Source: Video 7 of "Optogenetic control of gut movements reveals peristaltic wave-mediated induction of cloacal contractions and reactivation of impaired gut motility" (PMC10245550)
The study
The authors electroporate DNA into the gut mesoderm of chicken embryos so that the muscle layer of the hindgut and cloaca (the posterior orifice of the gut) carries ChR2(D156C)-mCherry, a blue-light-activated cation channel, or mCherry alone as control. Guts are dissected at embryonic day 12 and filmed in culture.

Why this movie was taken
It shows cloacae cut off from the hindgut and kept in medium with carbenoxolone (CBX, a gap junction inhibitor), before ("Pre-Photo") and during blue light. The opening card reads "Movie7 mCherry Pre-Photo"; the other conditions, including ChR2(D156C), probably follow as separate clips, but their order is not certain. Images are greyscale. The white outline marks the optical fibre. Light: 470 nm, 20-ms pulses at 5 Hz for 2 s, once every minute. Images were taken at two frames per second; a min:sec clock is printed and may restart with each clip. No scale bar is visible in the frame seen.

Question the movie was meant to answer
How does the isolated, CBX-treated cloaca move before and during light pulses, and does this differ between mCherry and ChR2(D156C)?

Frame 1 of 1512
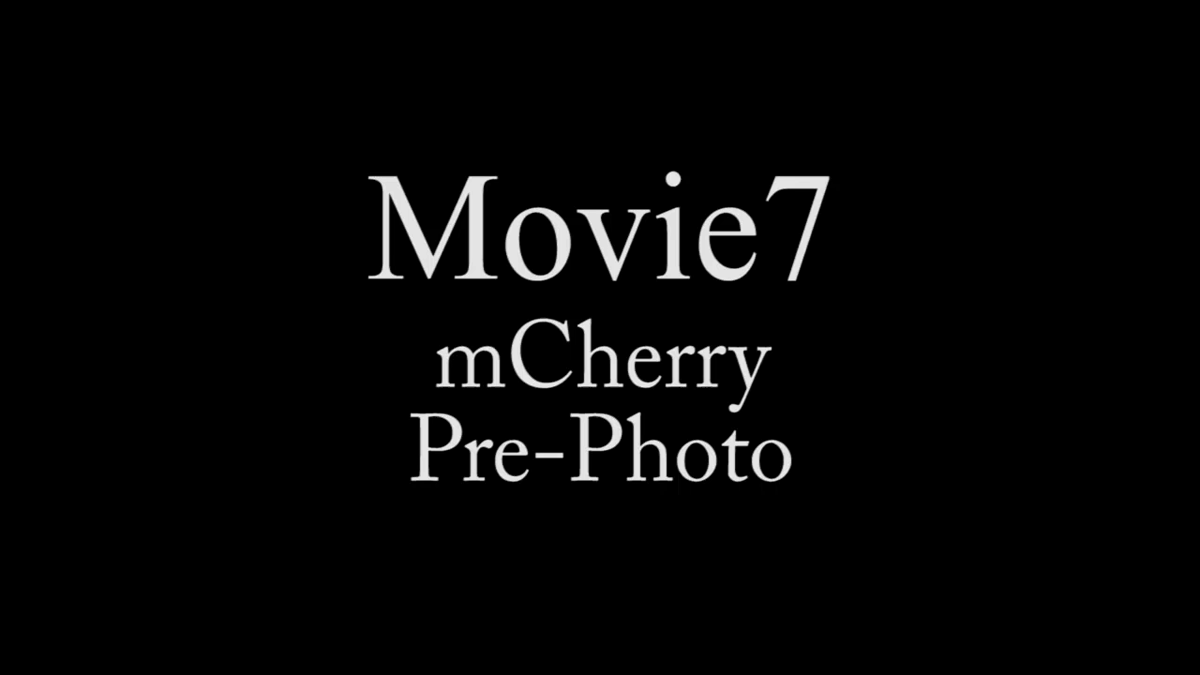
The cloaca is the muscular chamber at the posterior end of the chick gut, and by embryonic day 12 its wall should hold smooth muscle around an epithelial lining, with enteric neurons and probably interstitial cells of Cajal (ICCs) nearby. In embryonic gut generally, muscle contracts when depolarization raises its calcium, and gap junctions help pass that excitation between cells so that the wall tightens as a unit. Here the cloaca has been cut from the hindgut, which removes waves arriving from upstream, and bathed in carbenoxolone, which should weaken the coupling within it, although the drug also has other targets.

ChR2(D156C) would let blue light admit cations and depolarize the muscle cells that carry it; this mutant closes very slowly in other work, so a brief pulse train could have a prolonged effect. mCherry alone forms no channel, so that tissue controls for light, heat and electroporation. The experiment asks whether directly driven muscle can still contract the cloaca, and what movement persists without light.

The first cloaca is the mCherry control before illumination, so any motion will be spontaneous. The frame is only its title card: no tissue is visible yet, and its contractile state is still unknown.

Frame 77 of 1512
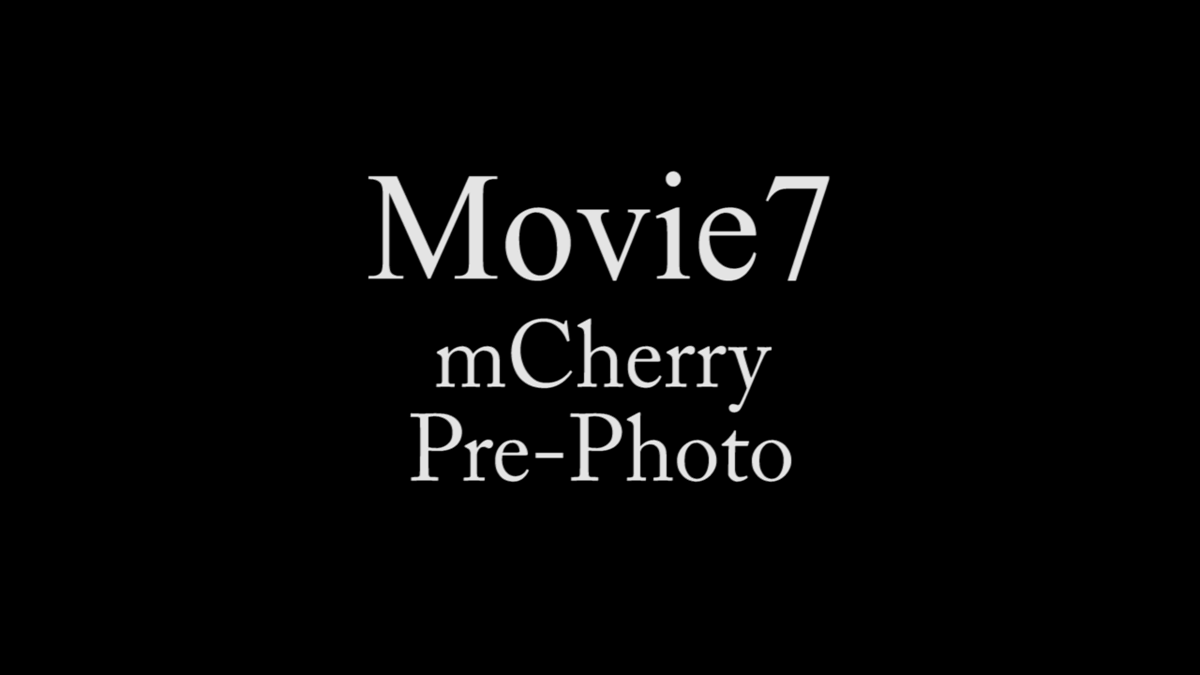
The mCherry cloaca has not yet come into view: the title card is still up, so these frames say nothing about whether its muscle is quiet or contracting, and the stretch should not be counted as a period of rest.

When the tissue appears, its unlit behaviour will set the baseline for everything after. If carbenoxolone has uncoupled the wall effectively, pacemaker or muscle cells might still fire on their own, and the cloaca would probably show weak, local or poorly coordinated twitches instead of a whole-wall squeeze. Strong, regular contractions of the entire chamber would instead suggest that enough coupling survives the drug, or that another route, such as enteric nerves or mechanical pull between neighbouring muscle cells, can synchronize it. Any such spontaneous rhythm must be known before a contraction that happens to follow a light pulse can be credited to the light.

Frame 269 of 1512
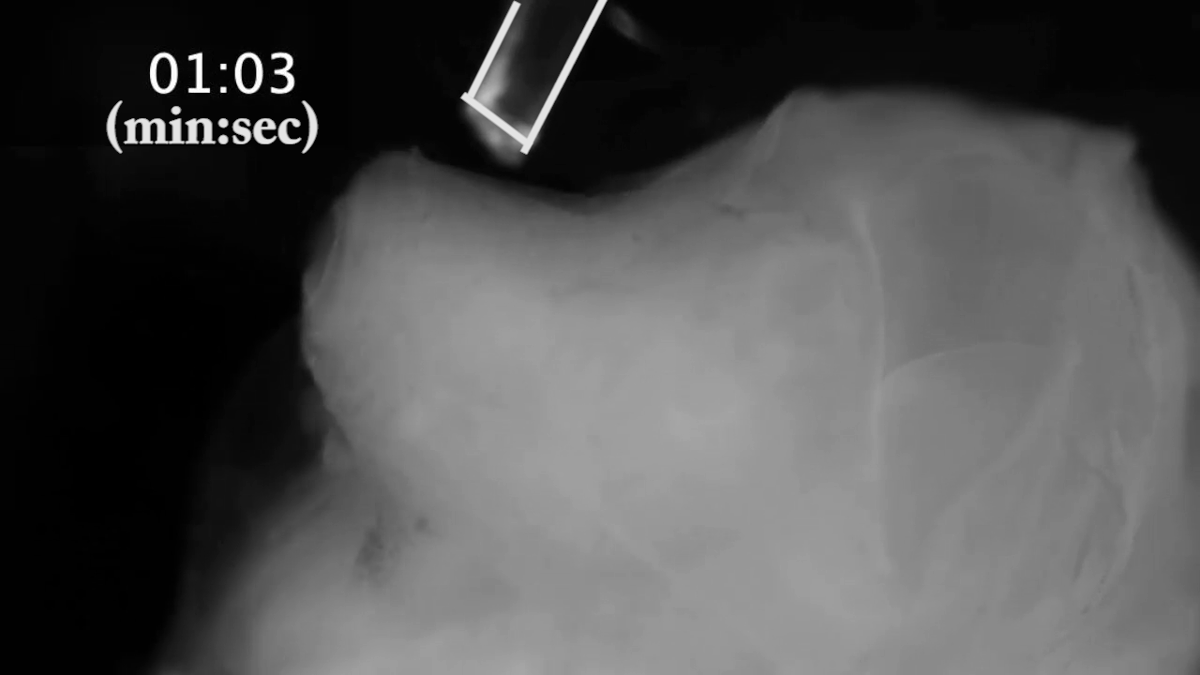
The mCherry cloaca contracts repeatedly without light. After about ten quiet seconds, its free end, which carries an opening, bends toward the fibre side and draws inward in five bouts, strongest near 0:20, 0:28, 0:39, 0:47 and 1:02. Between bouts it gives back only part of the movement, so the bends build on one another while the thin-walled opposite end shifts little. Passive drift, settling or rolling would not produce this repeated bending and release.

The likely cause is bursts of calcium entry in the smooth muscle, each shortening the wall facing the fibre before the last has fully relaxed, so that phasic contractions ride on rising tone. Muscle, pacemaker cells or local nerves could set the pace of 8-15 seconds. Rhythm surviving this drug has a precedent: organoids from chick hindgut muscle keep contracting every 12-14 seconds in carbenoxolone (PMC12373395). Carbenoxolone has not abolished contractility here, and large whole-chamber bends suggest that many cells still act together, although a strong local contraction could pull the rest passively. The opening looks narrower mainly because it turns edge-on, so sphincter-like closure cannot be claimed. With contractions this frequent, some will fall near a light pulse by chance.

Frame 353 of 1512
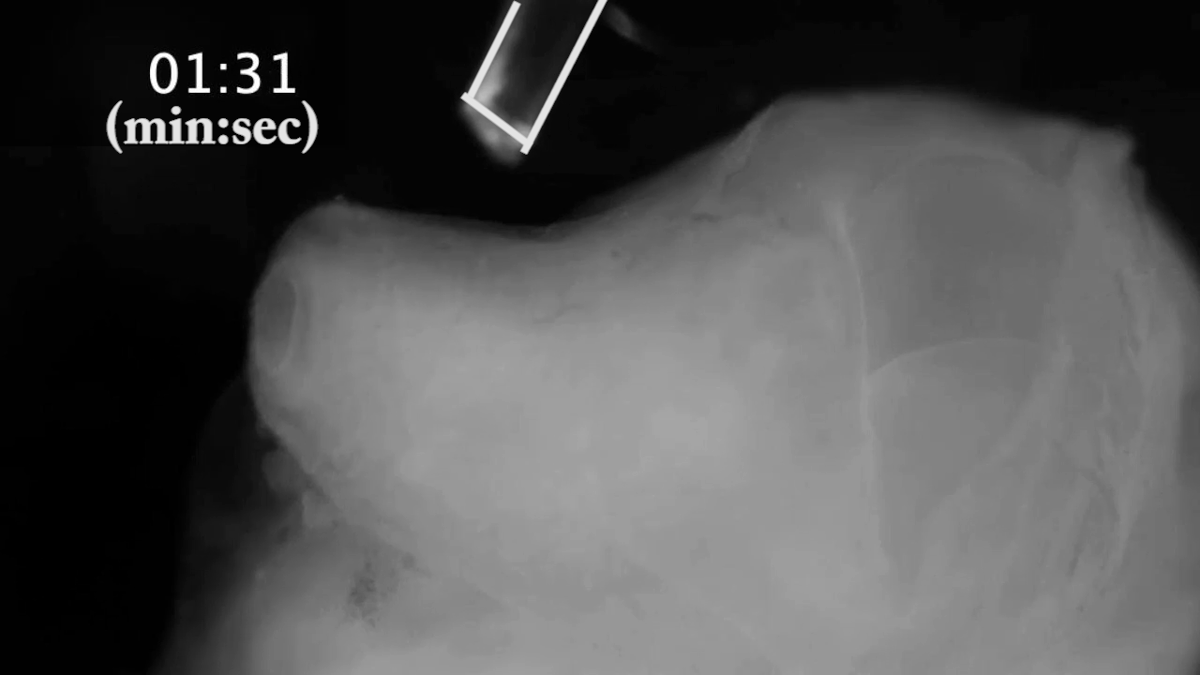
The control cloaca now relaxes without light: from the last of its repeated contractions, its free end swings back away from the fibre and stretches outward, while the thin-walled end barely shifts. Most of the return occurs between 1:03 and 1:17, then slows to a near standstill by 1:31. The fibre-facing wall lengthens and its hollow becomes shallower, as expected if the muscle that had shortened there is letting go.

Probably muscle calcium is falling and myosin is being switched off, while the elastic wall and any luminal fluid push the chamber back to shape, fast at first and then slower as the stored tension runs out. About a third of the inward pull and half of the lift are still held at the end, so some tone remains. The opening comes back into view mainly because the end turns, so sphincter relaxation is not shown.

No new bout starts in these 28 seconds, although the earlier ones came 8-15 seconds apart. The drive to the muscle therefore seems to come in clusters with pauses and not as a steady beat; nerves, pacemaker cells or a muscle refractory period could end a cluster.

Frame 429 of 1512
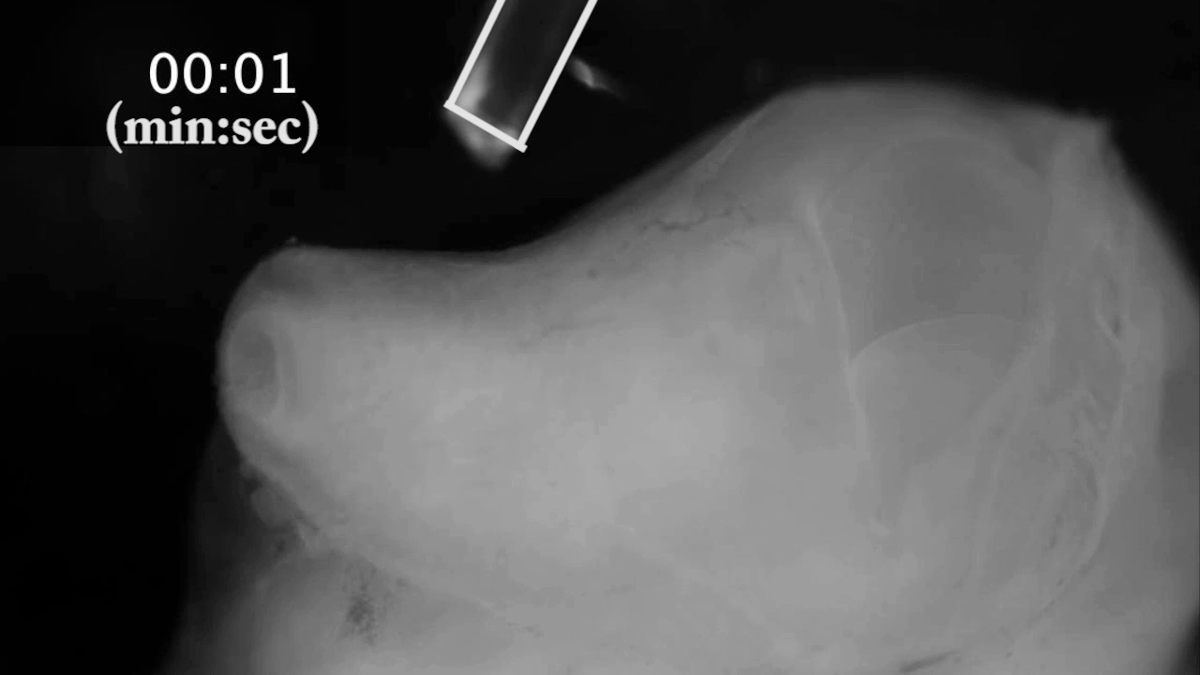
The control cloaca enters its illuminated clip in a more relaxed posture than it last showed. Its free end reaches farther out and away from the fibre, the fibre-facing wall near the opening is almost straight, and the opening faces us more. The fibre and tissue have both shifted slightly between clips, but that does not explain the free end's larger displacement relative to the rest of the chamber. The muscle has probably continued to lose tone during an unrecorded gap of unknown length, so neither the speed of this change nor any intervening contraction can be known.

The clock has restarted at 0:01, too early to credit this posture to light, and no flash is visible. Because mCherry forms no channel, pulses should not directly depolarize this muscle. The unlit clip held a cluster of contractions 8-15 seconds apart, so another could easily fall near a pulse by chance; only repeated contractions locked to the one-minute pulses would suggest a light effect such as heating.

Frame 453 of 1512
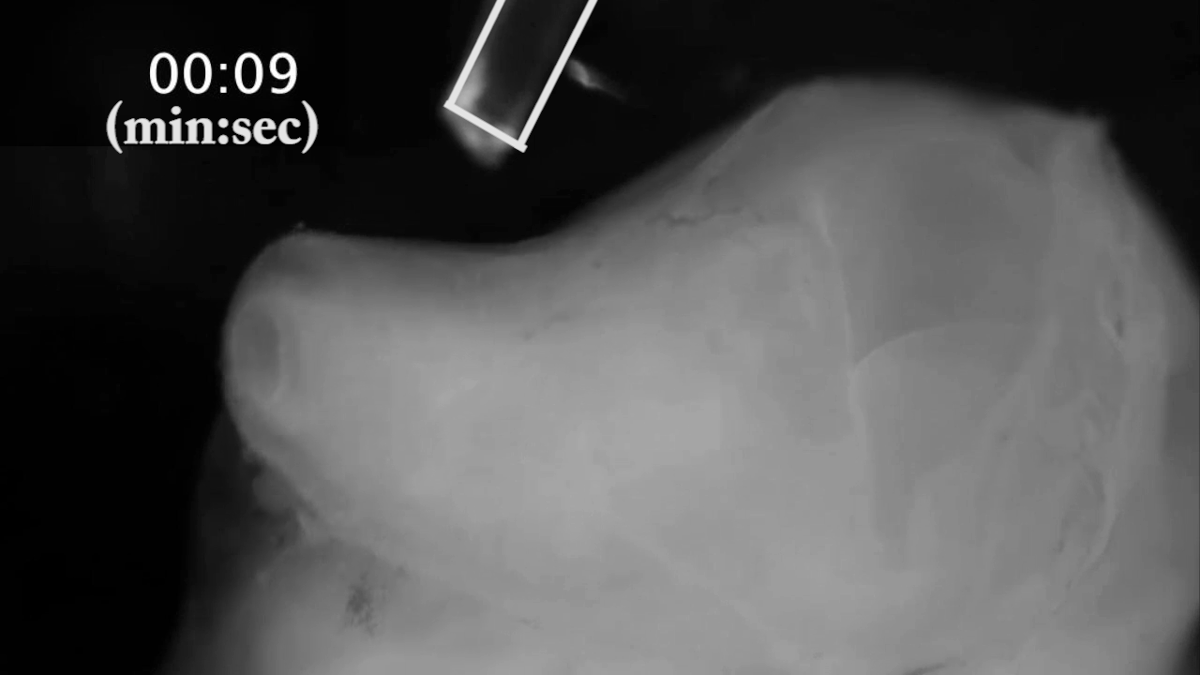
The control cloaca gives a brief, small contraction. Its free end holds nearly still to 0:03, jerks toward the fibre by 0:05, stays lifted to about 0:07, and has lost part of that displacement by 0:09. The thin-walled end hardly moves while the fibre-facing wall becomes more concave, so this is a bend and not a jolt to the whole preparation; the tissue beneath the free end seems to be tugged along slightly.

This bend lifts the free end only about a third as far as the unlit contractions did, but it rises about as fast as some of them. A short burst of electrical activity in the muscle probably lets in calcium briefly, and the stretched wall then springs back as force fades. The small size may mean that fewer cells took part, or that the wall has little background tone to add to after its rest.

No flash is visible, so whether a pulse preceded the bend is unknown. mCherry cannot carry the depolarizing current; spontaneous firing is the simplest explanation, given how active this cloaca was without light, although light or heat acting on native cells remains possible. A single event cannot decide.

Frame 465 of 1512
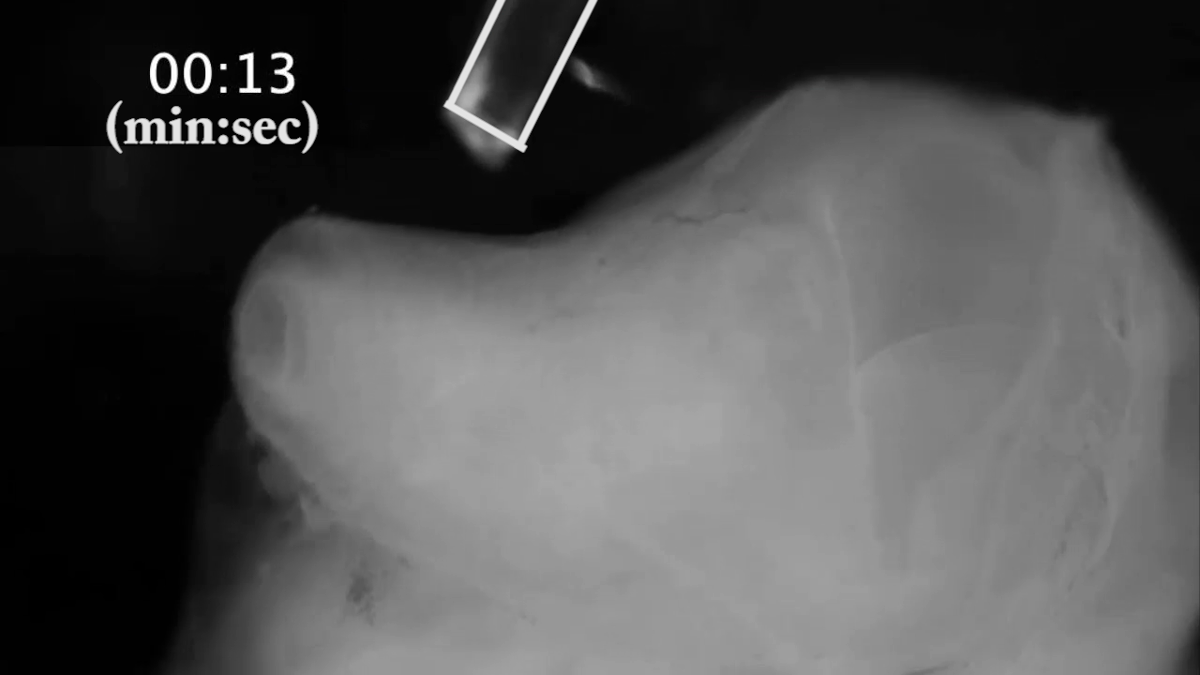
The control cloaca begins another small bend around its first marked light train. At 0:09-0:10 the free end is almost still; it starts to lift toward the fibre by about 0:11 and is still rising at 0:13, after the light marker has gone. The thin-walled end stays in place, so the chamber is flexing again, probably because muscle along the fibre-facing wall is shortening. The rise is gradual, unlike the earlier jerk.

The timing is suggestive, but mCherry cannot pass current, and this wall was already active. The marker appears only at 0:10-0:12, so the bend at 0:03-0:05 preceded this train and was most likely spontaneous, which settles the timing left open earlier. The new bend could be the next spontaneous burst falling near the light by chance, though heating or native light sensitivity remains possible. Repetition after later trains would be needed to separate these, and in this control a single movement near light is weak evidence of a response.

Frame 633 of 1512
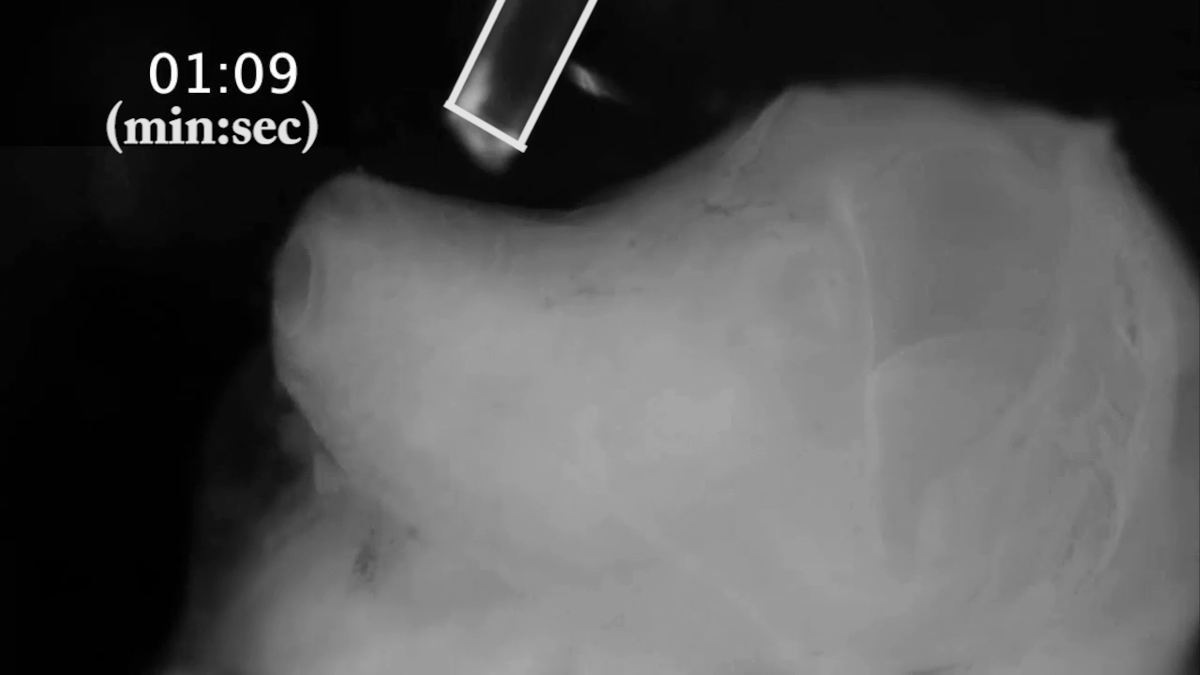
The control cloaca builds up a series of contractions, each starting from a more bent posture. Its free end gains a little lift by 0:20, then bends toward the fibre and draws inward near 0:29, 0:37, 0:50-0:53 and 1:01-1:05, partly relaxing between bouts. The last two are by far the strongest inward pulls. From about 1:05 the end sinks back outward, and by 1:09 about a third of the last inward pull has gone. The thin-walled end shifts only slightly, so flexion is combined with a small movement of the whole piece.

Each bout is probably a burst of calcium entry that recruits more muscle along the fibre-facing wall, and incomplete relaxation between bursts lets tone accumulate; local muscle, pacemaker cells or nerves could drive them. The spacing of roughly 8-15 seconds and the stepwise build-up resemble the unlit clip, so spontaneous activity explains them without light. The small bend around the first train fits as an early member of this series, although a delayed effect of light on its growth cannot be excluded. The coming train will meet muscle that is already relaxing from a strong contraction.

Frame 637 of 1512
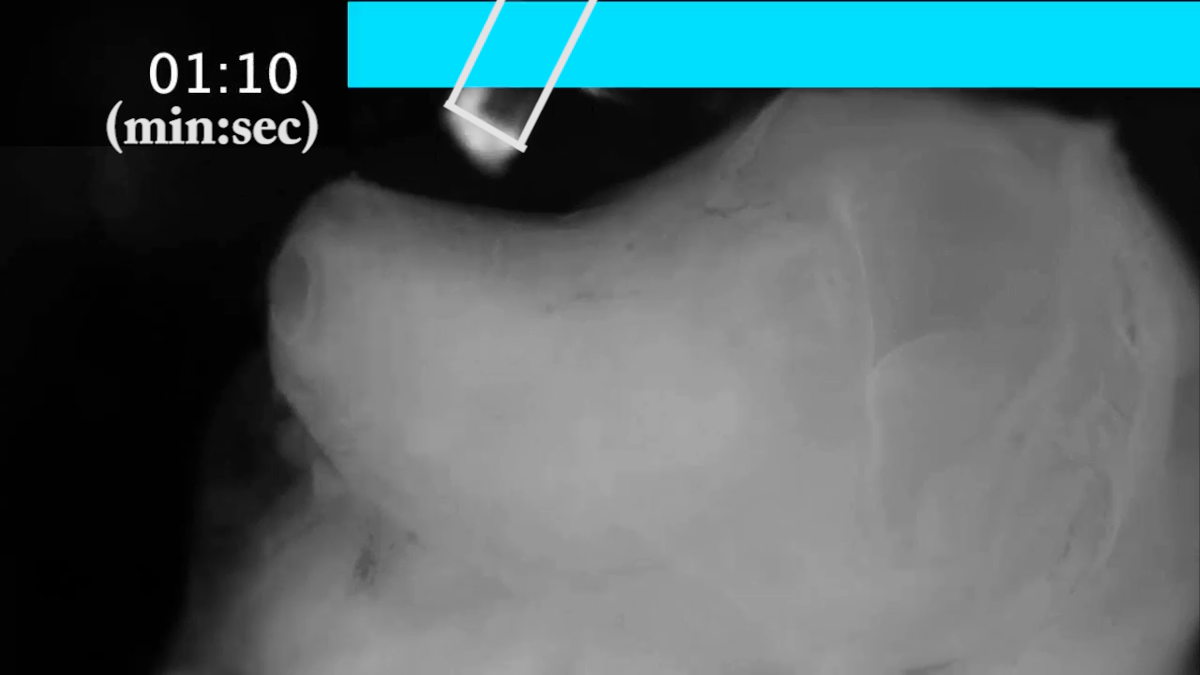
The control cloaca meets its second marked light train while its muscle is easing off, not tightening. Between 1:09 and 1:10 the free end slips slightly outward and away from the fibre, and the fibre-facing wall near the opening becomes a little less concave, while the thin-walled end stays put. The muscle is continuing to release the strong contraction that peaked at 1:01-1:05, probably as calcium falls and the elastic wall recoils.

The train has only just begun, and the release started several seconds before it, so light did not start this relaxation; a contraction with a lag of a second or more could still follow. So far the direction is opposite to the lift seen around the first train. That gives no support to a light-locked contraction in tissue lacking the channel; the next few seconds will be the fairer test.

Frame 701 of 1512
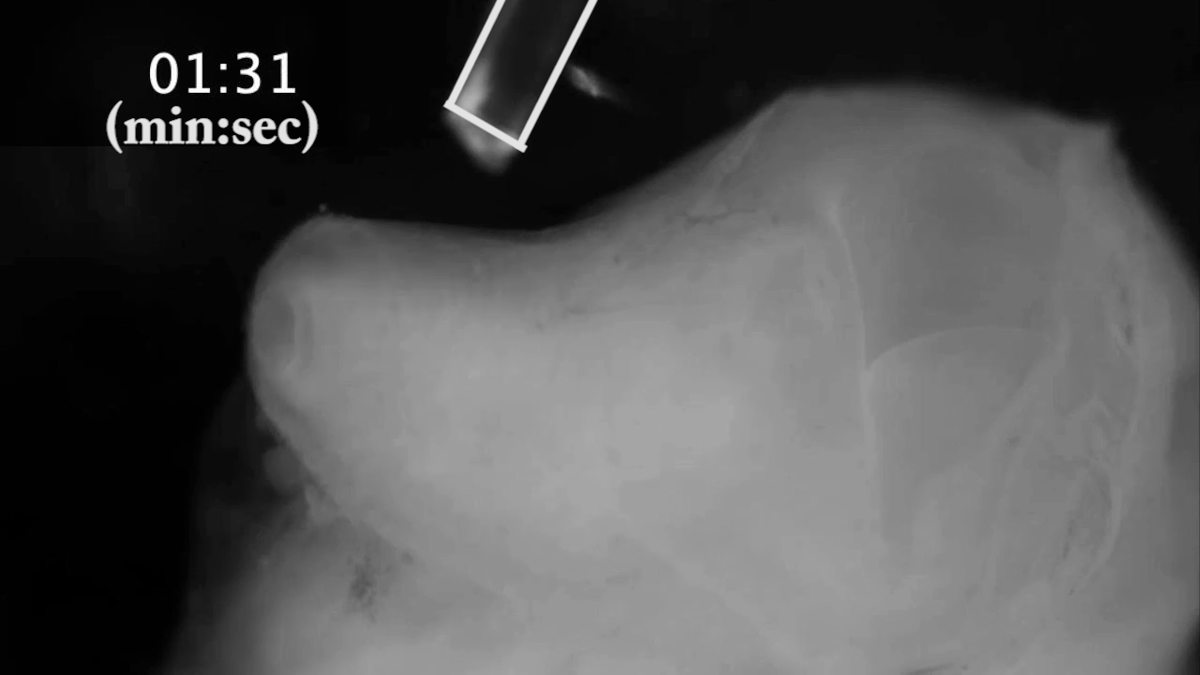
The control cloaca relaxes through and after its second light train. Its free end keeps sinking outward and away from the fibre, quickly to about 1:16 and then more slowly, almost stopping by 1:31. The fibre-facing wall straightens while the thin-walled end barely moves, so muscle along that wall is probably giving up the tone of the contraction that peaked at 1:01-1:05, as calcium falls and elastic recoil re-extends it. The speed and slowing finish resemble the unlit relaxation.

At 1:15-1:18 the rim of the opening narrows and becomes more pointed, the free end lifts very slightly, and the rim rounds out again over the next few seconds. This is probably a weak contraction confined to the end around the opening, although a slight turn could contribute; it only briefly interrupts the unbending.

No chamber-wide contraction follows this train, which weakens the case that the lift near the first one was light-driven. The rim twitch comes about five seconds after the train began, and this tissue is spontaneously active, so it is poor evidence for a response. Blue light can relax mouse colon muscle (PMC8716924), but this relaxation began before the train, so a spontaneous release is the simpler reading.

